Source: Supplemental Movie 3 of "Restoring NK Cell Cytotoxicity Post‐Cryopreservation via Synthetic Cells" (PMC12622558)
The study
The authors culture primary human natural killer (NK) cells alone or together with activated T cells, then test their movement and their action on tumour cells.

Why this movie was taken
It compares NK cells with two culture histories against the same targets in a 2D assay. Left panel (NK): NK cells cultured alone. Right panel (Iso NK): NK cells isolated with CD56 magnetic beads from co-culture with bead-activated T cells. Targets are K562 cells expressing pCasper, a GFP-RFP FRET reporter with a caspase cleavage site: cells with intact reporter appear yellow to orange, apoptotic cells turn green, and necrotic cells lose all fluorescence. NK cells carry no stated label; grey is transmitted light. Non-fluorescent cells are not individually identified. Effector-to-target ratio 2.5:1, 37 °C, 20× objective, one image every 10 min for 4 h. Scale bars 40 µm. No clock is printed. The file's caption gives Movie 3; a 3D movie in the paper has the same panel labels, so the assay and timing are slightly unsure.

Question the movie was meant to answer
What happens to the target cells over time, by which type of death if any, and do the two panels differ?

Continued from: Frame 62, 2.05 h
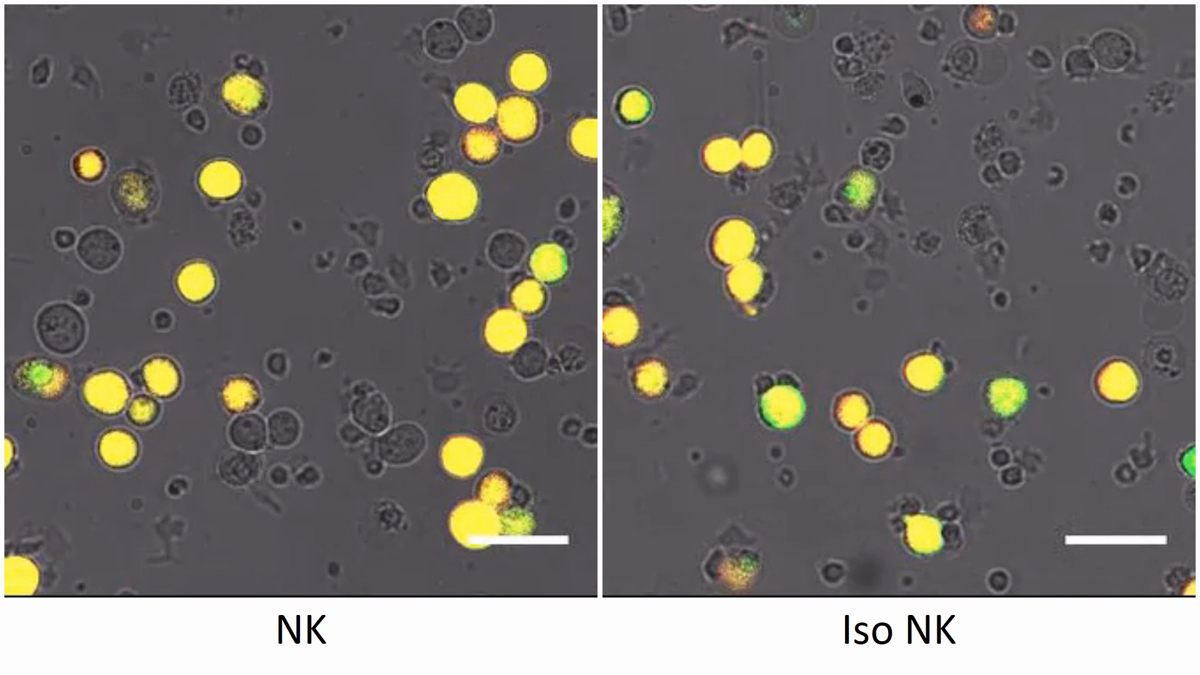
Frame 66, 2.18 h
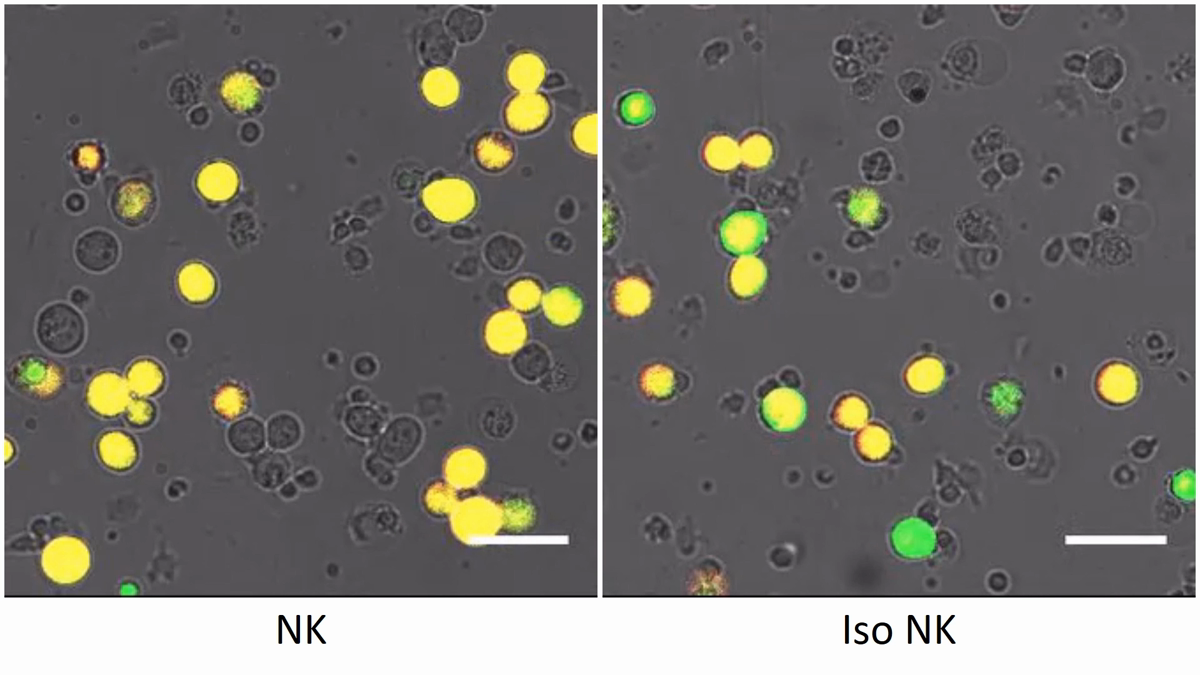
Iso NK cells now push several targets into caspase activation within a single new image. The lowest K562 cell, pointed between small, probable NK cells before, rounds up and becomes uniformly GFP-dominant. It stays bright, so its membrane still holds the reporter. The upper cell of the vertical pair and the small target at upper left gain GFP-dominant rims around an intact-looking core; in the small target the GFP-to-RFP balance rises from about 1.1 to 2.8. These rims encircle the cells, which argues against channel misregistration; saturation in the thick centre probably hides cleavage. The upper cell's touching partner stays mostly intact, so death depends on each cell's own hit. The target right of centre, newly cleaved last time, fades to GFP speckles, repeating the step from apoptosis to leakage.

NK cells cultured alone change less: one speckled target shifts further toward GFP, while most bright ones persist. The faded cell at upper left still holds patchy reporter. The Iso NK lead now widens.

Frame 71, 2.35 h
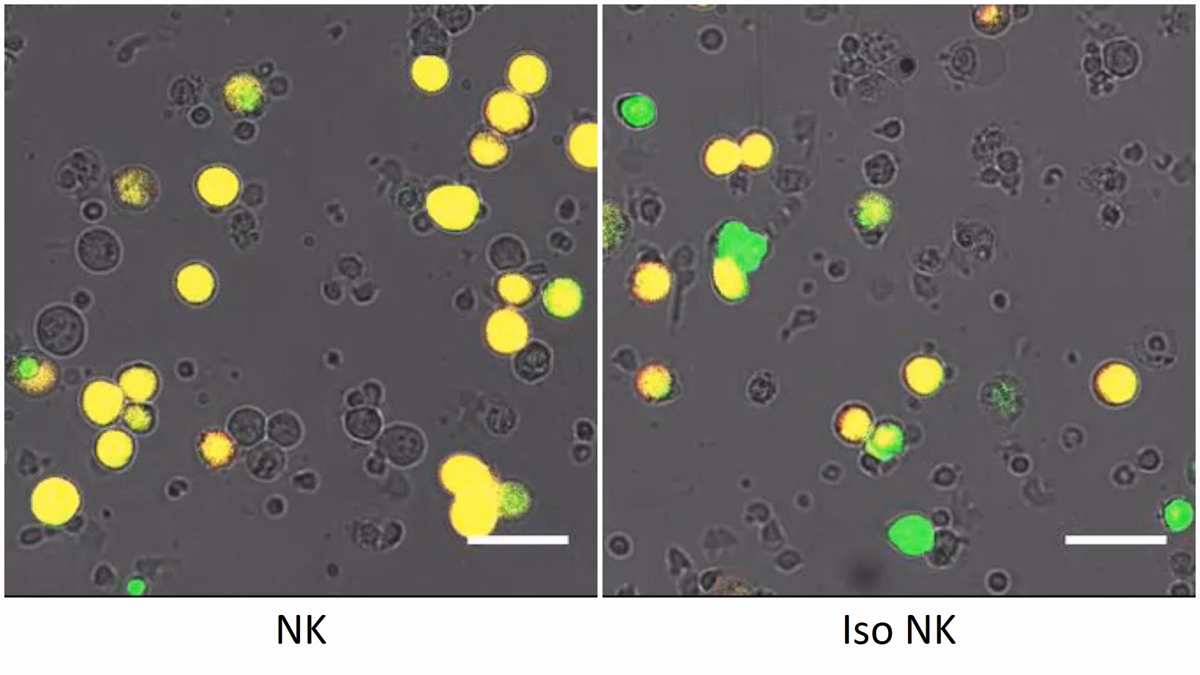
Iso NK cells' targets now finish a death programme that was only partly visible before. The upper K562 cell of the vertical pair loses its intact-looking core, becoming GFP-dominant and lobed within one new image. This fits extensive caspase cleavage followed by apoptotic blebbing. The small target at upper left also turns almost wholly GFP-dominant, supporting the idea that GFP-rich rims mark early cleavage hidden by saturation in the thick core. The lower cell of the central pair now gains such a rim, while the vertical pair's partner stays mostly intact.

The central target with the long-lasting rim is gone, together with the small cells attached to it. A dark granular body lies near its place, but it is only about half the target's width and could be a probable NK cell, so lysis and displacement cannot be separated. Right of centre, the speckled cell fades further.

With NK cells cultured alone, a small, dim RFP-dominant cell gives way to a granular body without an observed GFP phase, suggesting membrane failure or missed cleavage. Most bright targets persist, so the Iso NK lead in caspase-driven death grows.

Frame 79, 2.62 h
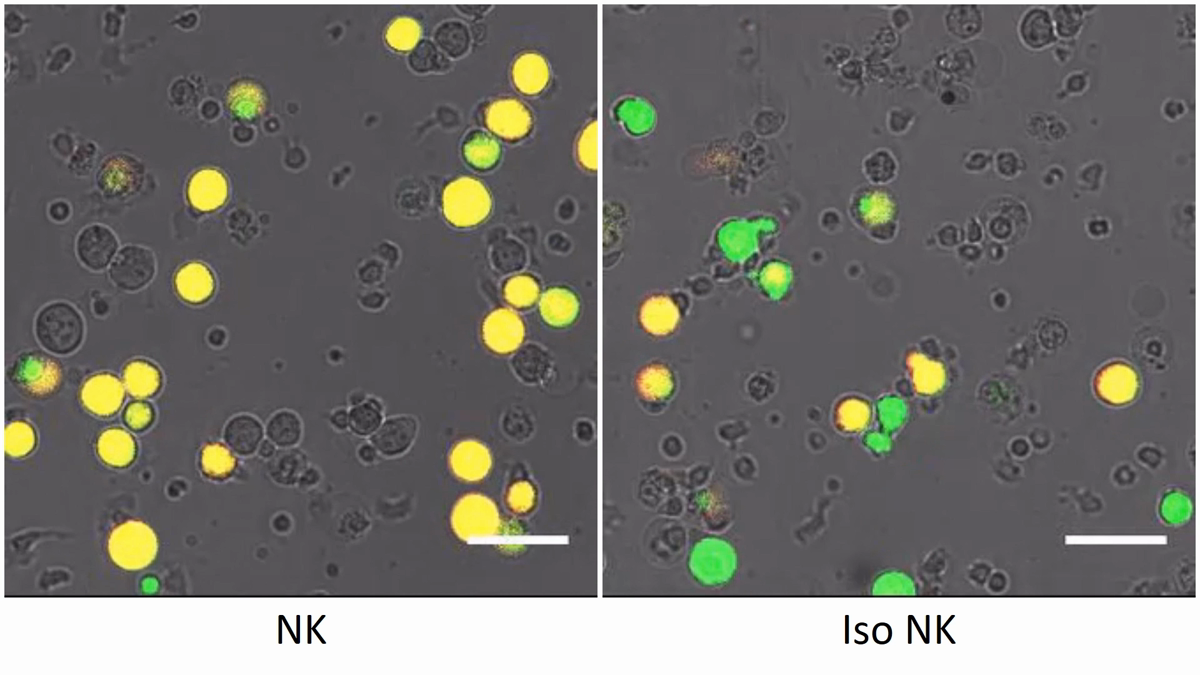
Iso NK cells now kill by both routes side by side. In the upper touching pair, one K562 cell becomes a faint, RFP-tinged remnant by the next new image while its partner stays bright. By the following image only a diffuse patch beside small, granular cells remains. No GFP-dominant phase appears, so membrane rupture, probably by perforin, is likely for at least the first cell, although brief cleavage or displacement of the second could be missed.

Caspase-driven death also advances. The vertical pair's lower cell, intact-looking until recently, develops a thick GFP-dominant rim around a shrinking core, so its earlier sparing was only a delay. Its neighbour contracts and extends a bleb-like projection. The central pair's rimmed cell becomes wholly GFP-dominant and lobed, supporting the early-cleavage reading. A large GFP-dominant cell newly in view has no visible history.

With NK cells cultured alone, the lowest cell of the upper-right stack shifts gradually to GFP over two images, a clear caspase-driven death. Most bright targets persist there, so the Iso NK lead remains.

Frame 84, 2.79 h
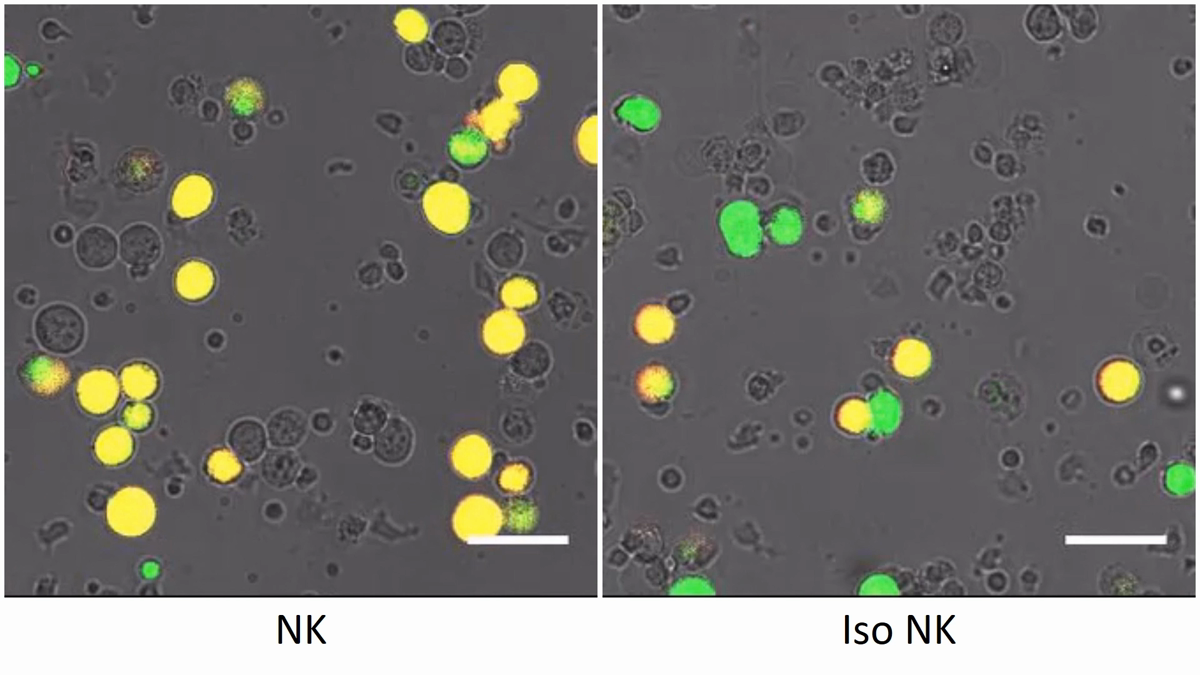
NK cells cultured alone now complete a kill of their own. In the right-hand group of three, the K562 cell that already carried a GFP-shifted signal is replaced, within one new image, by a granular body without reporter. This was probably caspase cleavage followed by membrane failure, although the shift was only partial. Its smaller neighbour becomes notched. In the upper-right stack, the lowest cell shifts further toward GFP, and the cell above it turns ragged with RFP-rich projections. Those projections could be early blebs or movement between channel exposures, because cleavage would favour GFP.

On the Iso NK side, the vertical pair's lower cell loses its last intact-looking core, so both partners are now GFP-dominant. The upper partner and the central GFP-dominant cell become rounder, as blebs can retract while the membrane still holds reporter. The diffuse remnant above has emptied, supporting lysis. A lobed bright target rounds up with intact reporter, so shape change alone does not mark death. Iso NK remains ahead, but this interval narrows the contrast.

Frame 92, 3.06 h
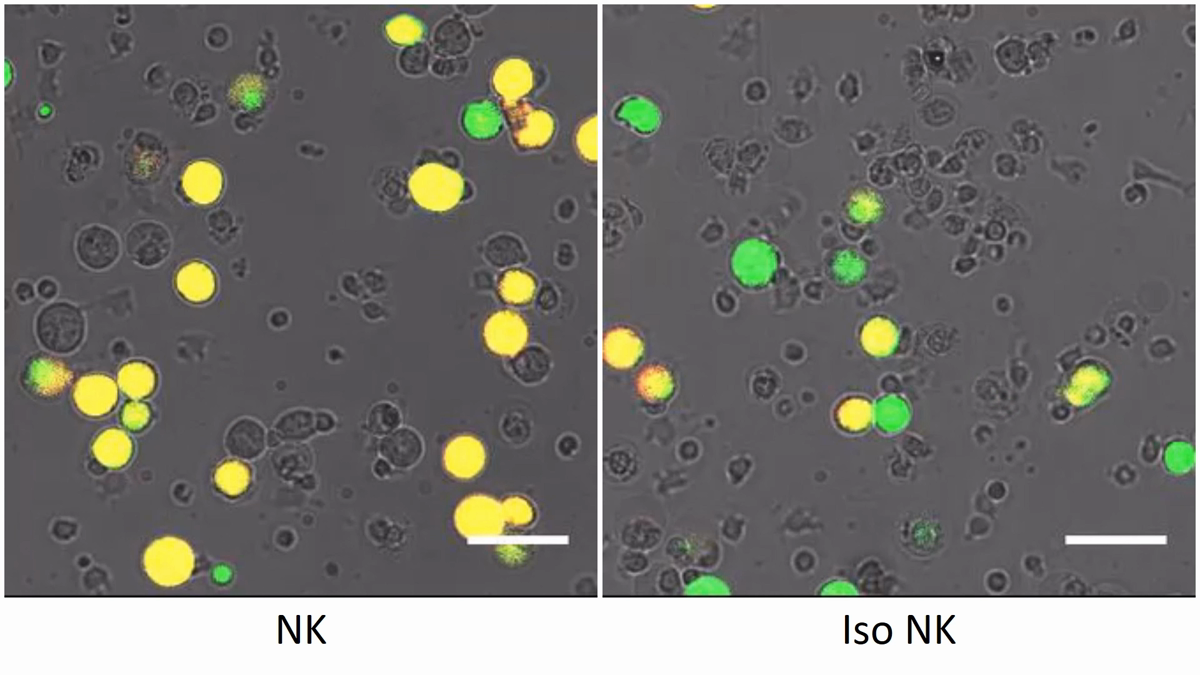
Iso NK cells push another followed target into caspase-driven death. The isolated K562 cell on the right keeps its reporter largely intact at first, then by the next new image becomes elongated, patchy and GFP-shifted, with small, probable NK cells at its edge. The central bright target, after shifting position, shows a thin GFP-rich margin only in the second new image; it could be early cleavage or channel offset. In the cleaved vertical pair, the cells separate; the larger rounds up and stays bright while the smaller dims, so membrane failure follows cleavage after very different delays.

NK cells cultured alone also advance one death: the partly shifted cell of the upper-right stack becomes uniformly GFP-dominant but remains round and reporter-filled. The uppermost target beside unlabelled round cells, smaller than before, gains a faint GFP-rich edge, perhaps the start of cleavage. The RFP-rich projections on the stack's neighbouring cell vanish, then return while the cell body keeps intact reporter, so movement between channel exposures is now likelier than blebbing. Most bright targets persist there, whereas few remain on the Iso NK side, though drift makes totals approximate.

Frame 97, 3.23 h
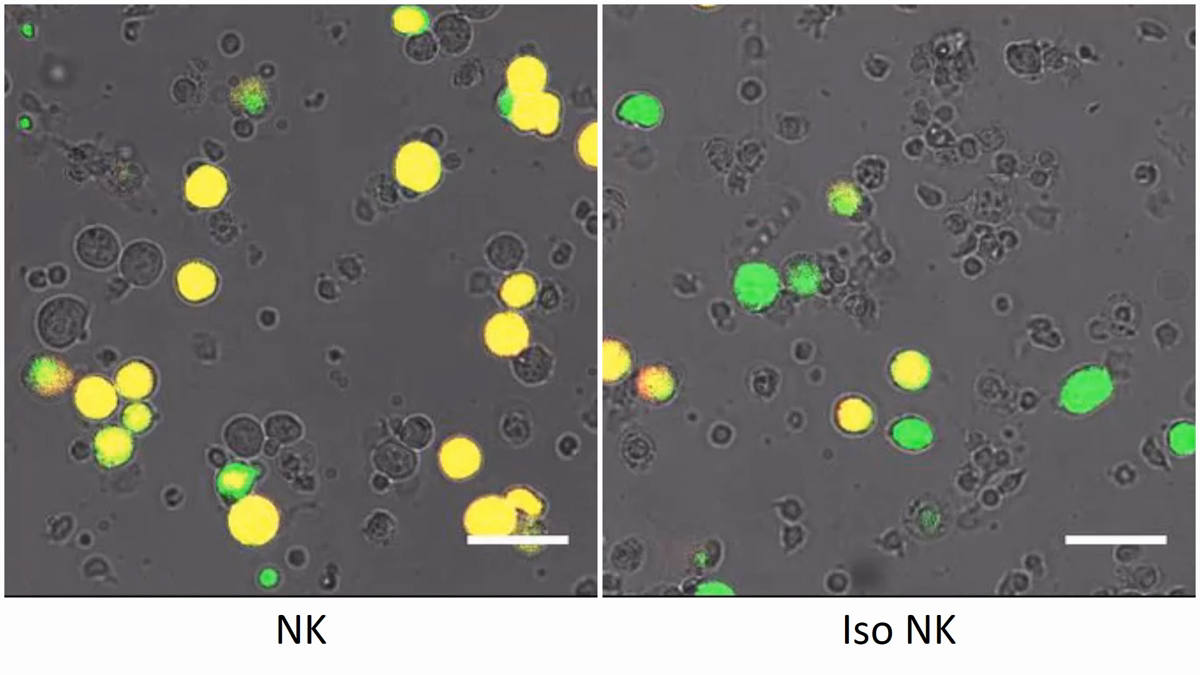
NK cells cultured alone now trigger an abrupt caspase-driven death. The K562 cell below the round unlabelled pair, intact in the last image, has a thick GFP-dominant margin, a shrinking intact-looking core and a pointed corner, with small, probable NK cells at its edge. Cleavage became visible within about 10 min, so when these cells do deliver a hit, it can act as fast as on the Iso NK side. A bright K562 cell has drifted against it without losing reporter. The uppermost target beside unlabelled round cells now has a GFP-dominant rim along part of its edge, covering about a sixth of its area, so a slower cleavage is probably under way there too. The lowest target of the left cluster also becomes mottled and slightly GFP-shifted. The GFP-dominant cell of the upper-right stack is mostly hidden by, or displaced behind, its neighbours, so its fate is unclear.

On the Iso NK side, the isolated right-hand target becomes uniformly and brightly GFP-dominant and slightly larger. Cleavage is now extensive while the membrane still holds reporter. The smaller, earlier cleaved cell dims further. Iso NK still leads, with few intact targets left, but NK cells alone are adding kills.

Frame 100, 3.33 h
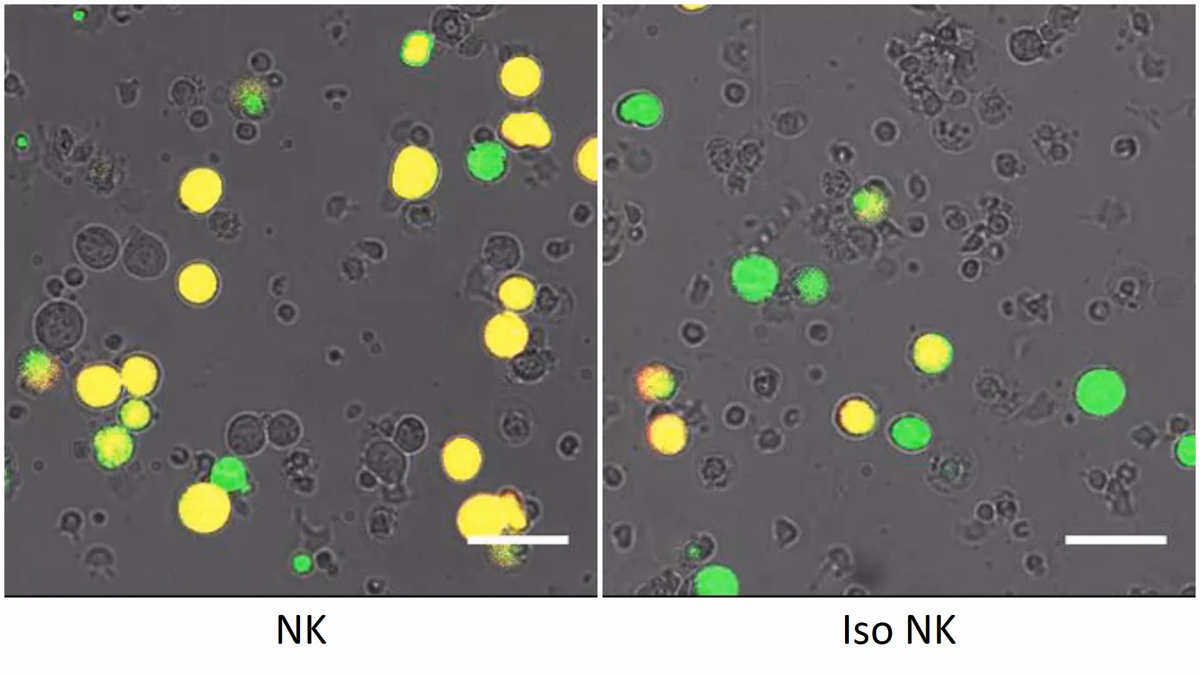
NK cells cultured alone complete the caspase activation they had just started. The K562 cell below the round unlabelled pair loses its intact-looking core and becomes uniformly GFP-dominant within one new image, with small, bleb-like protrusions. The larger K562 cell touching it keeps intact reporter, so death stays confined to the cell that was hit. In the upper K562 cell beside unlabelled round cells, the GFP-rich rim spreads from one side to most of the edge, now about a quarter of its area, so cleavage advances gradually there. In the upper-right stack the cells separate, and the cleaved one reappears round and bright: it had been hidden, with its membrane still holding reporter.

On the Iso NK side, no followed intact target newly commits. The right-hand cleaved cell rounds up without dimming, so full cleavage again precedes membrane failure. A patchy target among small cells becomes more speckled, and a faint GFP-speckled remnant lower down nearly empties. The central target's GFP-rich margin persists and is slightly wider. Iso NK remains ahead, but with few intact targets left, new deaths now come mainly from the NK side.

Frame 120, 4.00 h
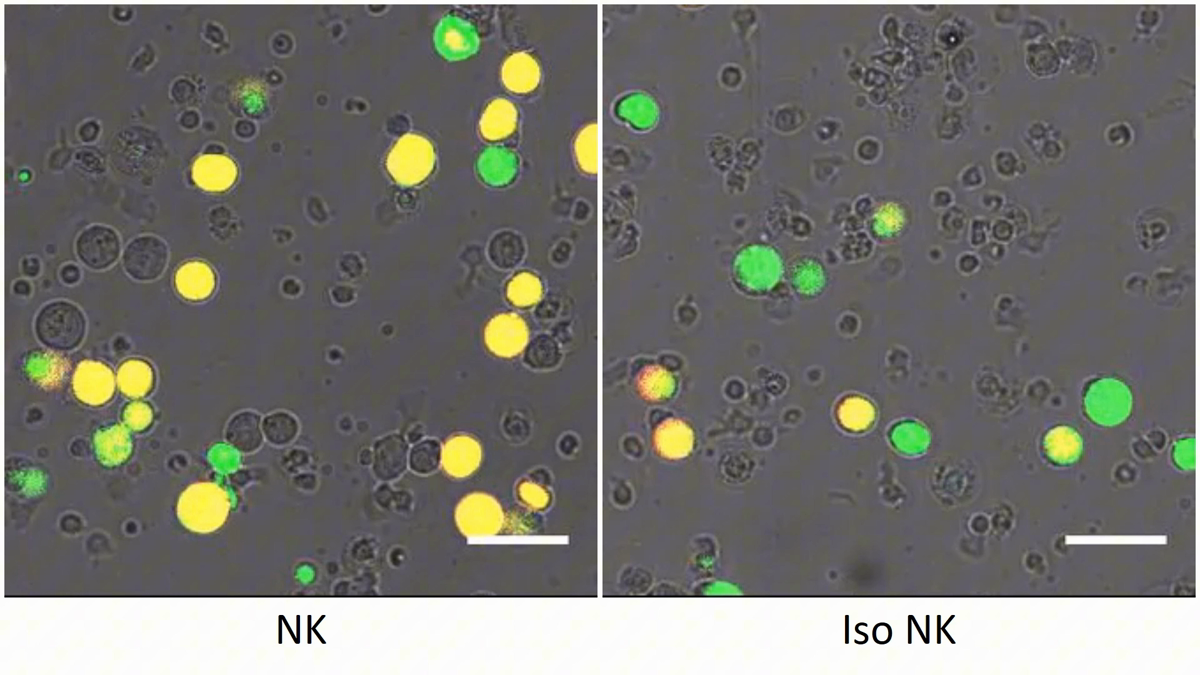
NK cells cultured alone are still adding apoptotic deaths in the one new image this interval holds, which arrives near its start; the later stillness is repetition, not an end to killing. The K562 cell beside the upper unlabelled cells, if the displaced cell is the same one, now has a thick GFP-dominant shell around a shrunken core. Its projected area has nearly doubled, so it has either swollen and flattened as cleavage advanced or been replaced by another cell. The fully cleaved cell below the unlabelled pair shrinks and leaves a small GFP-dominant fragment, probably an apoptotic body. At the lower right, a small K562 cell bent between a large neighbour and a probable NK cell comes free and keeps intact reporter, so being touched and deformed has not yet killed it. A faint GFP-dominant cell enters view at the near edge without a visible history.

On the Iso NK side, the central target with the GFP-rich margin vanishes and a patchy, GFP-shifted cell of similar size appears far to its lower right, either the same cell displaced or a new arrival. The fully cleaved cells mostly stay bright, while a remnant empties. Iso NK ends with few intact targets and mainly caspase-driven deaths; NK cells alone leave many intact. Drift, unlabelled targets and single fields limit this comparison.

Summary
NK cells kill K562 targets by contact, probably delivering granzymes through perforin. Caspase cleavage makes pCasper GFP-dominant; membrane failure then empties the cell. Both fields began with about 15 mostly intact targets (0.00 h), while small, irregular probable NK cells kept arriving. The first death followed from an intact target came with NK cells alone by 0.61 h, and looked lytic: both signals fell together without an overall GFP shift. By 1.04 h an Iso NK target had gone from intact to GFP-shifted to an empty ghost within a few images. From 1.48 to 2.79 h, caspase activation spread through the Iso NK field, most sharply at 2.18 h, including both cells of a touching pair, and one or two targets, probably sisters from a division, emptied with no visible GFP phase (2.62 h). NK cells alone killed more sparsely: a first GFP-shifted death by 1.48 h, a slow one in the lower-left cluster over 1.0–2.0 h, and clear ones at 2.62 h and from 3.23 h. At the end only two or three Iso NK targets looked largely intact, against roughly 13 with NK cells alone. The file holds 25 distinct images; at the stated 10 min spacing, late events truly fall up to about half an hour later than these frame-derived times.

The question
The movie answers this partly. Targets die in both panels, mostly by visible caspase activation (Iso NK at 1.04, 2.05, 2.18 and 2.79 h; NK at 1.48, 2.62 and 3.23–3.33 h). A minority lose reporter without a GFP phase, which suggests primary necrosis (NK at 0.61 h, Iso NK at 2.62 h), although 10 min sampling could miss brief cleavage. Iso NK cells leave far fewer intact targets, best seen by comparing 0.00, 2.79 and 4.00 h. The size of that difference and the balance of death types remain uncertain: there is one field each, targets drift in and out, bright signal saturates, unlabelled targets are possible, and NK cells are not labelled. Rough counts of small unlabelled bodies were similar in the two fields over the first 2 h, so an early NK shortage does not obviously explain the gap.

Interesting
1. Membrane failure follows cleavage after very different delays. One Iso NK target cleaved by 2.05 h had faded at 2.18 h, while the larger cell of the vertical pair stayed bright from about 2.4 to 4.00 h. Perforin dose or repeated hits may set the delay. The variation is fairly certain, its cause is not. Test: 1 min imaging with a membrane-impermeant dye and labelled NK cells.

2. Small cells gather around granular remains, especially on the Iso NK side (2.79 and 4.00 h). This could reflect recruitment, slow detachment or simple aggregation. Clustering is clear, cell identity is not. Test: label NK cells and measure contact times with and without targets.

3. Large, smooth unlabelled cells, more numerous with NK cells alone from the start, persist there but become scarce with Iso NK, where granular bodies accumulate. Reporter-negative targets may be dying uncounted; confidence is low to moderate. Test: dye all K562 cells before mixing, with a no-NK control.

